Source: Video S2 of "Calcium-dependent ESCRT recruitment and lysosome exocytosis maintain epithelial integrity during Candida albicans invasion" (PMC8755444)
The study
The authors examine how epithelial cells cope with the fungus Candida albicans, whose hyphae secrete candidalysin, a pore-forming peptide toxin. They use TR146 cells, an immortalized human oral epithelial line, exposed to the fungus or to synthetic toxin.

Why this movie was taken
To view calcium and the plasma membrane together in living cells treated with 30 µM synthetic candidalysin, with calcium in the medium. No fungus is present. Green is GCaMP6s, a transiently transfected cytosolic calcium sensor (brighter when calcium rises); not every cell need express it. Magenta is FM4-64, a lipophilic dye that stains the plasma membrane and does not cross intact bilayers. Single merged confocal view. A white arrowhead in some frames marks a site chosen by the authors. Stated timing is one image every 20 s for 30 min, but the file has only 48 frames and no clock, so real time per frame and the moment of toxin addition are uncertain. Scale bar 5 µm.

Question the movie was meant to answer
What, if anything, happens to cytosolic calcium and to the plasma membrane during toxin exposure, and how do the two relate in time and place?

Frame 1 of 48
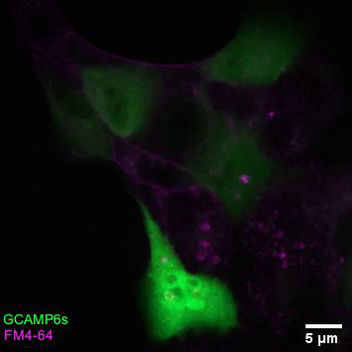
These TR146 oral epithelial cells form a small attached patch, each enclosed by a plasma membrane that holds cytosolic calcium near 100 nM against roughly millimolar calcium outside. Pumps and exchangers maintain that ten-thousand-fold gradient, so even small holes would let calcium rush in. Candidalysin is known to form such pores, and the experiment asks whether calcium enters and how the membrane responds at the same places; in other cells, calcium entry triggers repair by exocytosis, endocytosis or shedding of damaged membrane.

At present the patch looks largely intact. FM4-64 traces thin, smooth membranes at cell contacts and along the free edge, without obvious blebs. It also marks puncta and small rings inside several cells, most likely endosomes that internalized dye from the surface, so uptake is already under way. Most GCaMP6s-expressing cells are dim, consistent with low resting calcium, and some neighbours show almost no sensor. One tapered cell at the patch margin is far brighter, with round vacuoles excluding the sensor, some rimmed by FM4-64. It may have high calcium or simply more sensor; a single frame cannot separate these. Because the moment of toxin addition is unknown, this is a starting point rather than a proven untreated baseline.

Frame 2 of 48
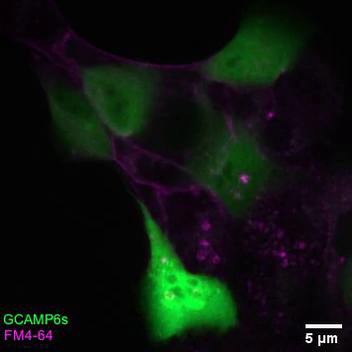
The left-margin cell and the cell at the upper free edge have probably begun to let cytosolic calcium rise. GCaMP6s more than triples in the first and rises by about three quarters in the second, after allowing for background. The rise is diffuse through each cell body, with no hot spot at the membrane. That would fit a small leak through early pores spreading through the cytosol, but store release or spontaneous activity could look the same. The tapered cell is already so bright that it is a poor reporter of a further rise.

The other expressing cells give no separate evidence of calcium entry. The central cell, the cell between it and the left margin, and FM4-64 at the contacts all brighten by about the same factor, 1.4, in this one step. A change shared by sensor and dye is more likely optical than physiological, and only the excess in the two responding cells points to calcium. Membranes remain smooth and unblebbed, and the endosome-like rings barely move, so there is no visible structural response yet.

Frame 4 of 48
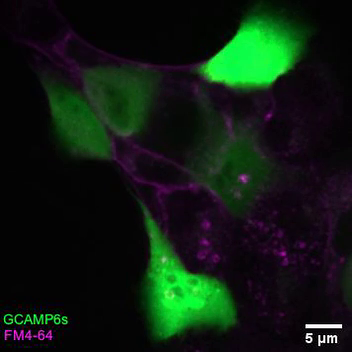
The cell at the upper free edge undergoes an abrupt calcium surge. Its GCaMP6s signal rose slightly at first, then jumped about fourfold within one frame interval, reaching the top of the display range over much of the cell body. A slow rise followed by a surge would fit candidalysin pores accumulating until influx outruns the pumps, perhaps amplified by store release, though this movie cannot separate those sources. Calcium spreads through a cell this size within seconds, so the entry site is already lost, and saturation hides any hot spot.

The left-margin cell also responds clearly, in its own way: its signal climbs step by step and has more than doubled again since frame 2, without a jump. The central cell and the cell between it and the left margin level off instead. Such divergence argues against focus drift as the cause. Uneven pore loading or pumping capacity could explain why one cell surges while its neighbour ramps.

FM4-64 shows no clear blebbing or new membrane accumulation around either responding cell, so here calcium rises before any visible membrane remodelling.

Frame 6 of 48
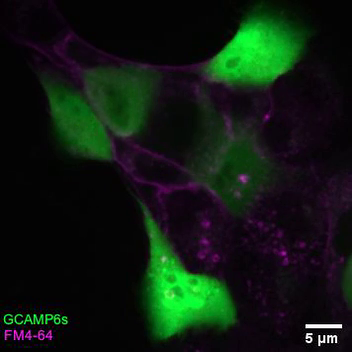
The cell at the upper free edge is bringing its calcium back down. GCaMP6s falls out of saturation within one frame interval, then declines further by frame 6, remaining well above its pre-surge level. Neighbours do not dim in parallel, so focus drift or bleaching is unlikely. Calcium pumps and mitochondrial uptake have probably caught up with a brief influx or store release, while a residual leak may hold the elevated level. Pore closure or removal could also contribute, but is not visible here.

The left-margin cell moves the opposite way: its GCaMP6s keeps climbing and is now about three times its frame 2 level. Its whole cell body brightens, so this is a substantial, slowly built rise rather than a spike, as expected if supply exceeds clearance by a small margin for several frames. A cell at the far right margin starts to brighten in frame 6, while the central cell and the cell beside it hold nearly steady. Calcium responses therefore remain staggered from cell to cell.

FM4-64 along these cells stays smooth, without clear blebbing.

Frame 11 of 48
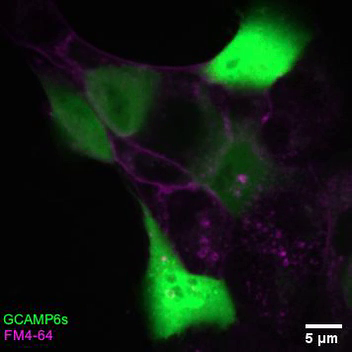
The cell at the upper free edge is cycling its cytosolic calcium rather than settling. GCaMP6s falls to a low around frames 8 to 9, begins to recover, then climbs back to the top of the display range in parts of the cell by frame 11. Clearance therefore overtook supply only briefly. Renewed influx through candidalysin pores, or store release and refilling as in ordinary calcium oscillations, could drive this second surge; the movie cannot yet separate them.

The left-margin cell passes the crest of its slow rise around frames 6 to 7, loses about a third of its signal by frames 9 to 10, then holds at a level still well above where it began. The far right margin cell's rise is briefer, peaking at frame 7 and fading almost to background by frame 11, while the central cell barely changes. These opposing courses argue against a shared focus or bleaching effect and suggest that many cells can still pump calcium out.

FM4-64 still shows smooth contacts and nearly stationary endosome-like rings. A small spot appears at the left-margin cell's outer free edge from about frame 8 and gradually strengthens, the first local membrane change, though too small to call shedding or repair.

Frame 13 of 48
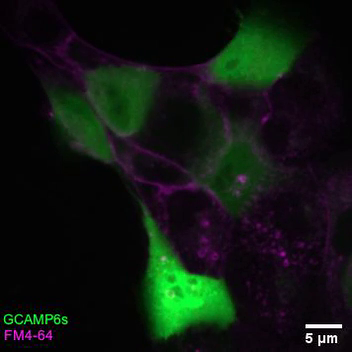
The cell at the upper free edge is clearing its second calcium surge, so this rise was transient too. GCaMP6s leaves saturation by frame 12, then falls by about half across the whole cell body by frame 13. GCaMP6s releases calcium within seconds, so the decline probably tracks calcium itself as pumps and mitochondria outpace supply. Sensor leaking out is less likely, because the signal recovered fully after the first fall. Two surges with recovery between them fit oscillating store release or intermittent influx better than a steadily growing leak, though neither source is proven.

The left-margin cell also begins to lose calcium, though only slightly, while the central cell and the cell beside it hold nearly steady.

In that same left-margin cell, FM4-64 starts to build up along the lower free edge as a faint line, and the spot higher on this edge brightens. Other contacts do not strengthen, so the dye is not simply loading everywhere. Membrane may be gathering here by exocytosis, folding or budding after several frames of raised calcium, but nothing yet separates repair from damage.

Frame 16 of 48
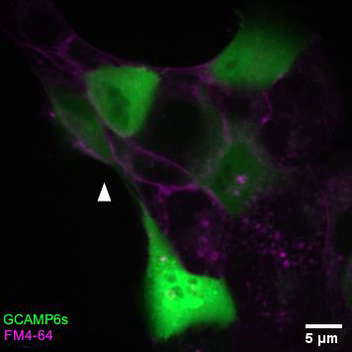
The cell between the left margin and the patch centre now begins its own calcium rise. GCaMP6s climbs slightly at first, then more steeply by frame 16. The cytosol brightens more than the darker central region, probably the nucleus, where the sensor may be scarce or calcium may lag, so this gradient need not mark an entry site. Accumulating candidalysin pores could produce such an accelerating rise, as could store release.

The adjoining left-margin cell moves the opposite way: by frame 16 its GCaMP6s has fallen to about half its frame 13 level. The cell at the upper free edge has largely finished clearing its second surge and levels off from frame 14. Neighbours thus still handle calcium independently, with no sign of a wave passing between them.

As the left-margin cell's calcium falls, FM4-64 keeps building along its lower free edge, nearly tripling in excess over the surroundings since frame 13, while other contacts hardly change. The dye continues to strengthen after most of the sensor's dimming, so unmasking alone does not explain it. The authors' arrowhead points toward the cell's lower tip, where I see no clear bleb or shed membrane yet.

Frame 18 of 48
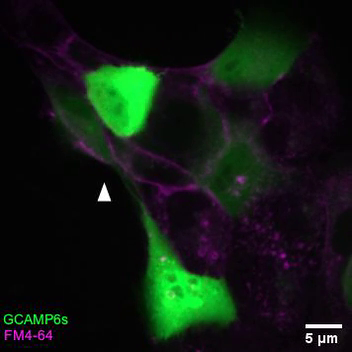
The cell between the left margin and the patch centre tips from an accelerating calcium rise into a full surge. GCaMP6s brightens through frame 17, most strongly in the thick cytosol facing the central neighbour, then reaches the top of the display range by frame 18. That uneven brightening could reflect more cytosol in the optical section rather than an entry site. The dimmer region now has a sharp oval edge and darker, nucleolus-like spots, supporting the nucleus reading; it brightens too, though light from cytosol above and below may contribute.

This slow-then-steep course repeats the upper free-edge cell's first surge, fitting pore influx that passes a threshold and perhaps recruits stores. That earlier cell drifts only slightly down and the left-margin cell stays low, while the far right margin cell starts a second rise, so recurrence is not confined to one cell.

FM4-64 shows no new bleb on the surging cell. On the quiet left-margin cell, it strengthens by about half again along the lower free edge, so membrane accumulation there proceeds after that cell's own calcium rise has subsided and while its neighbour surges.

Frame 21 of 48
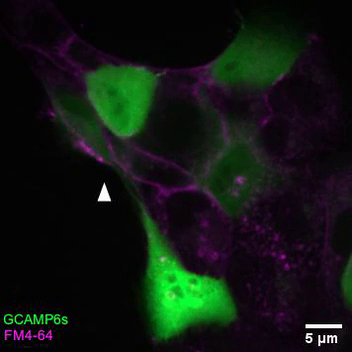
The cell between the left margin and the patch centre recovers from its surge, so this rise too was transient. GCaMP6s holds near its peak through frame 19, then falls by frames 20 and 21 while staying above its starting level. The cytosol dims more than the nucleus until the two nearly match, so thicker cytosol alone cannot explain the bright side. Cytosolic calcium was probably truly higher there, with pumps now clearing it and the nucleus lagging. Meanwhile the far right margin cell's second rise continues.

The clearer membrane change is on the left-margin cell. FM4-64 along its lower free edge, building since about frame 12, nearly doubles again from frame 18 and becomes beaded near the arrowhead. Sensor brightness there and FM4-64 at other contacts hardly change, so unmasking does not suffice. Membrane may be accumulating by exocytosis, folding or budding, or dye may be entering damaged bilayer; release is not visible. This cell's bulk calcium is low now but was clearly raised earlier, so the build-up follows a calcium rise rather than coinciding with one. A faint FM4-64 patch also emerges at the outer corner of the upper free-edge cell, where that cell meets its neighbour, well after its two surges.

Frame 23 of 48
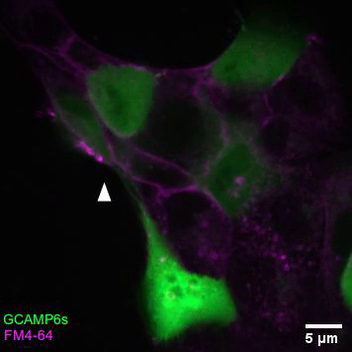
The cell between the left margin and the patch centre keeps clearing calcium from its surge. GCaMP6s falls clearly by frame 22 and by less in frame 23, a slowing decline expected as pumps approach a new balance with any remaining leak. The fall spans the whole cell body, so the lagging nucleus is probably emptying too. The far right margin cell meanwhile reaches the peak of its second calcium rise, brighter than its first at frame 7.

On the left-margin cell, the membrane change accelerates. FM4-64 along the lower free edge grows by about half again in two frames, and its beads become brighter and more distinct, especially the one nearest the arrowhead. Beside the older spot higher on this edge, a faint ring now projects outward. Other contacts do not brighten, so general dye loading is unlikely. Local exocytosis, folding or budding of membrane would fit, as would lipid exposed by damage; the beads remain attached, so shedding is not shown. This cell's bulk calcium stays low, so remodelling proceeds without a concurrent surge, though a brief local influx remains possible. The FM4-64 patch at the upper free-edge cell's outer corner also strengthens, so local build-up is not unique to one cell.

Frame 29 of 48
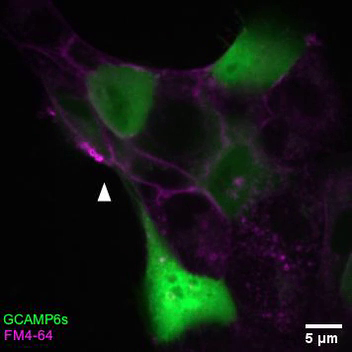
The left-margin cell is packaging its local membrane build-up into vesicle-like structures. The FM4-64 beads on its lower free edge brighten further, and by frame 29 some show bright rims around darker centres. Small blebs, budding vesicles or tightly folded membrane would produce such profiles, whereas simple dye staining of a flat, damaged patch would not. In other cells, calcium-dependent ESCRT machinery removes damaged membrane in vesicles [PMC9622947], but here the structures stay attached, so release remains unproven. This cell's GCaMP6s sinks back to about its first-frame level, so packaging continues after its bulk calcium has recovered.

The cell at the upper free edge begins a third calcium rise from about frame 25. It starts in the half of the cell nearest the free edge, where the signal doubles by frame 29 to 30 while the far half gains only about a quarter. Locally sustained influx or store release could hold such a gradient. The far right margin cell loses its second rise, while the cell between the left margin and the patch centre levels off. Calcium handling remains independent from cell to cell.

In the sensor-poor cell beside the tapered cell, the endosome-like FM4-64 rings have blurred into a diffuse haze. They may be fusing, dispersing or leaving the optical section.

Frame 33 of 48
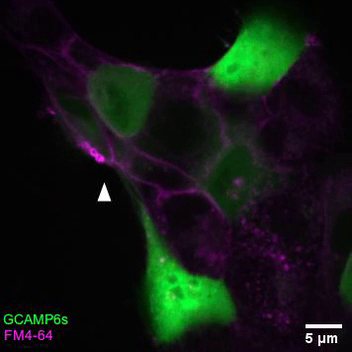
The cell at the upper free edge tips into its third calcium surge. GCaMP6s creeps up through frame 32, led by the half nearest the free edge, then jumps across the whole cell body by frame 33, nearing the top of the display range. This repeats the slow-then-steep course of its first surge, which suggests a threshold. Slow influx through candidalysin pores could prime calcium-sensitive store channels that then open together, though a sudden new influx remains possible. Peaks near frames 4, 11 and now 33 are unevenly spaced, so this is not a regular oscillator; changing pore load, clearance or store refilling could set the interval. The far right margin cell also begins a third, smaller rise, while the cell between the left margin and the patch centre dims slightly.

On the left-margin cell, the FM4-64 vesicle-like cluster stays attached and brightens only a little, so accumulation there is slowing. Its bulk calcium stays low. The surging cell also carries remodelled membrane: the FM4-64 cluster at its outer corner persists, and a small spot emerges on its free edge at about the time of the surge. Surges and membrane build-up can therefore occur in the same cell, although the largest build-up is in the quiet one.

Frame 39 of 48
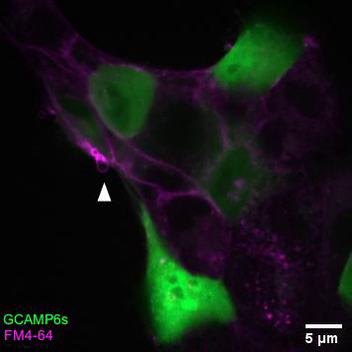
The left-margin cell now pushes a membrane bleb outward from its remodelling site. FM4-64 first protrudes at frame 34, outlines a small ring with a dark lumen by frame 35, and by frame 39 encloses a bleb about 1.1 µm across between rim centres, still in contact with the bead cluster. The beads have partly rearranged, so accumulated membrane may be feeding the bleb. Outward budding fits ESCRT-mediated shedding of toxin-damaged membrane, but pressure-driven blebbing is also possible and release is not seen. The dark lumen does not exclude cytosol, because this cell's sensor is dim. Its bulk calcium still shows no surge.

The upper free-edge cell clears its third surge more slowly than the second, pausing near frames 35 to 37, perhaps because leak or store release persists. A small FM4-64 spot stays at its free edge, visible even while the sensor was brightest, so dimming has not merely unmasked it. The cell between the left margin and the patch centre regains calcium slightly, and the far right margin cell holds its third rise. In a neighbouring cell near the tapered cell, FM4-64 puncta brighten steadily on one side, which could mean endosomes gathering or moving into the optical section.

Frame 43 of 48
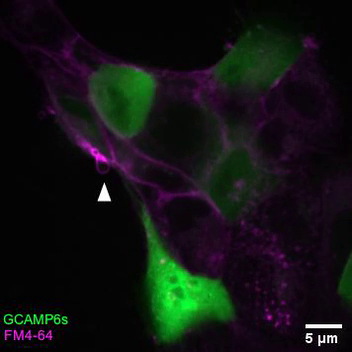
The cell at the upper free edge finishes clearing its third calcium surge. GCaMP6s falls by roughly a fifth to a third per frame through frame 42, then levels off by frame 43, and the half nearest the free edge returns almost to the level of the rest. Supply through pores or store channels probably kept the decline slow until it waned, and clearance then won, so the pumps need not have been failing.

The cell between the left margin and the patch centre moves the opposite way, with a small second calcium rise. Its cytosol facing the central neighbour brightens again while the nucleus lags, the same pattern that preceded its first surge, so repeated rises are not peculiar to one cell.

On the left-margin cell, the FM4-64-rimmed bleb grows to about 1.5 µm between rim centres, still touching the bead cluster. Pressure-driven blebs typically retract over 1 to 2 minutes [PMC4632591], so continued enlargement over several minutes argues against that ordinary cycle. It does not exclude a pressure bleb that has failed to rebuild its cortex, and release is still not shown. This cell's bulk calcium stays low. The FM4-64 spot on the upper free-edge cell also remains, without clear growth.

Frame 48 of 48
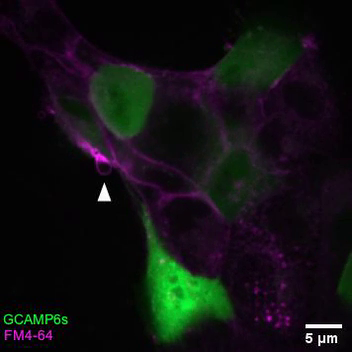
The cell between the left margin and the patch centre makes one more brief calcium rise without a full surge. GCaMP6s hovers through frames 44 to 46, jumps across cytosol and nucleus together in frame 47, then drops back near its frame 43 level by frame 48. Neighbours do not change with it, so this is probably a real short transient rather than an illumination change. Supply stayed too brief or too weak to build the earlier surge, or clearance kept pace. The upper free-edge cell stays near its post-surge level.

On the left-margin cell, the FM4-64-rimmed bleb enlarges further, to about 1.8 µm between rim centres, and keeps contact with the dense membrane cluster. Growth without retraction further weakens an ordinary transient pressure bleb, but neither scission nor release is shown.

By the end, toxin-exposed cells have shown repeated, mostly reversible calcium rises. The strongest membrane build-up and budding occur in a cell whose calcium rose early and had recovered before the bleb formed. Local calcium-triggered, ESCRT-mediated repair remains plausible, but this movie does not show calcium entry at the budding site or prove resealing.

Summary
TR146 cells keep cytosolic calcium low by pumping it out against a steep gradient, which candidalysin pores are expected to short-circuit. Expressing cells responded independently, and their large rises were mostly reversible. The cell at the upper free edge surged near frames 4, 11 and 33, clearing each time. The cell beside the left-margin cell surged at frames 18–19, recovered, and made smaller rises around frames 43 and 47. The far right margin cell, dim at rest, rose three times, peaking near frames 7, 22–23 and 34–38. The left-margin cell climbed steadily to a crest at frames 6–7, about three times its frame 2 level, halved by frame 14 and was back at its starting level by frame 29.

FM4-64-stained membrane then accumulated on that cell's lower free edge: a faint line from frames 12–13, beaded by 20–21, vesicle-like by 29, with an attached bleb emerging at 34–35 and still enlarging at 48 (about 1.8 µm). Local budding could remove damaged membrane. Other work reports that cells shed candidalysin on microvesicles, by ESCRT-dependent and perhaps other routes [PMC12847973], but no release was seen here. At 20 s per frame the file spans about 16 min; if it covers 30 min, intervals are about 38 s.

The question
Partly answered. Calcium rises, repeatedly and transiently, in several cells, and membrane builds up and blebs locally. In the left-margin cell a substantial whole-cell calcium rise (crest at 6–7) comes first, membrane starts to accumulate as calcium falls (12–16), and the bleb forms after calcium has recovered (34). The upper free-edge cell repeats that order on a smaller scale: an FM4-64 cluster grows at its outer corner from frames 19–26, after two surges, and a free-edge spot appears near its third. The order fits calcium-triggered repair, but another cell surged without clear build-up, and causality, entry site and resealing are not shown. No untreated control is included, and the first-to-second-frame brightening is partly shared by sensor and dye.

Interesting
1. Surges start slowly, then jump, and repeat irregularly. Before the upper free-edge cell's third surge, the half nearest the free edge brightened for several frames ahead of the rest (frames 25–32). Pore influx may prime regenerative store release, perhaps from one side. I am fairly sure of the pattern, unsure of the source. Calcium-free medium, and separately thapsigargin with faster imaging, could separate influx from stores.

2. The clear FM4-64 build-up sits on free edges and an exposed corner, while most cell contacts stay smooth. Toxin may reach exposed membrane more easily, or free edges may bud more readily. I am moderately sure of the location, though outward buds are easier to see there and few cells are sampled. Labelled toxin, z-stacks, and sparse versus confluent cultures, with ESCRT-III (CHMP4B) and a submembrane calcium sensor, would test this.

3. Endosome-like rings in the sensor-poor cell beside the tapered cell blur and fade gradually, clearly by about frame 26, while puncta on one side of a neighbouring cell brighten from about frame 34. General bleaching is unlikely because contacts do not dim. The rings may fuse with the surface and supply repair membrane, but movement through the optical section is just as possible. Confidence is low. LAMP1 surface staining, pH-sensitive exocytosis reporters and z-stacks with vehicle controls could distinguish these.

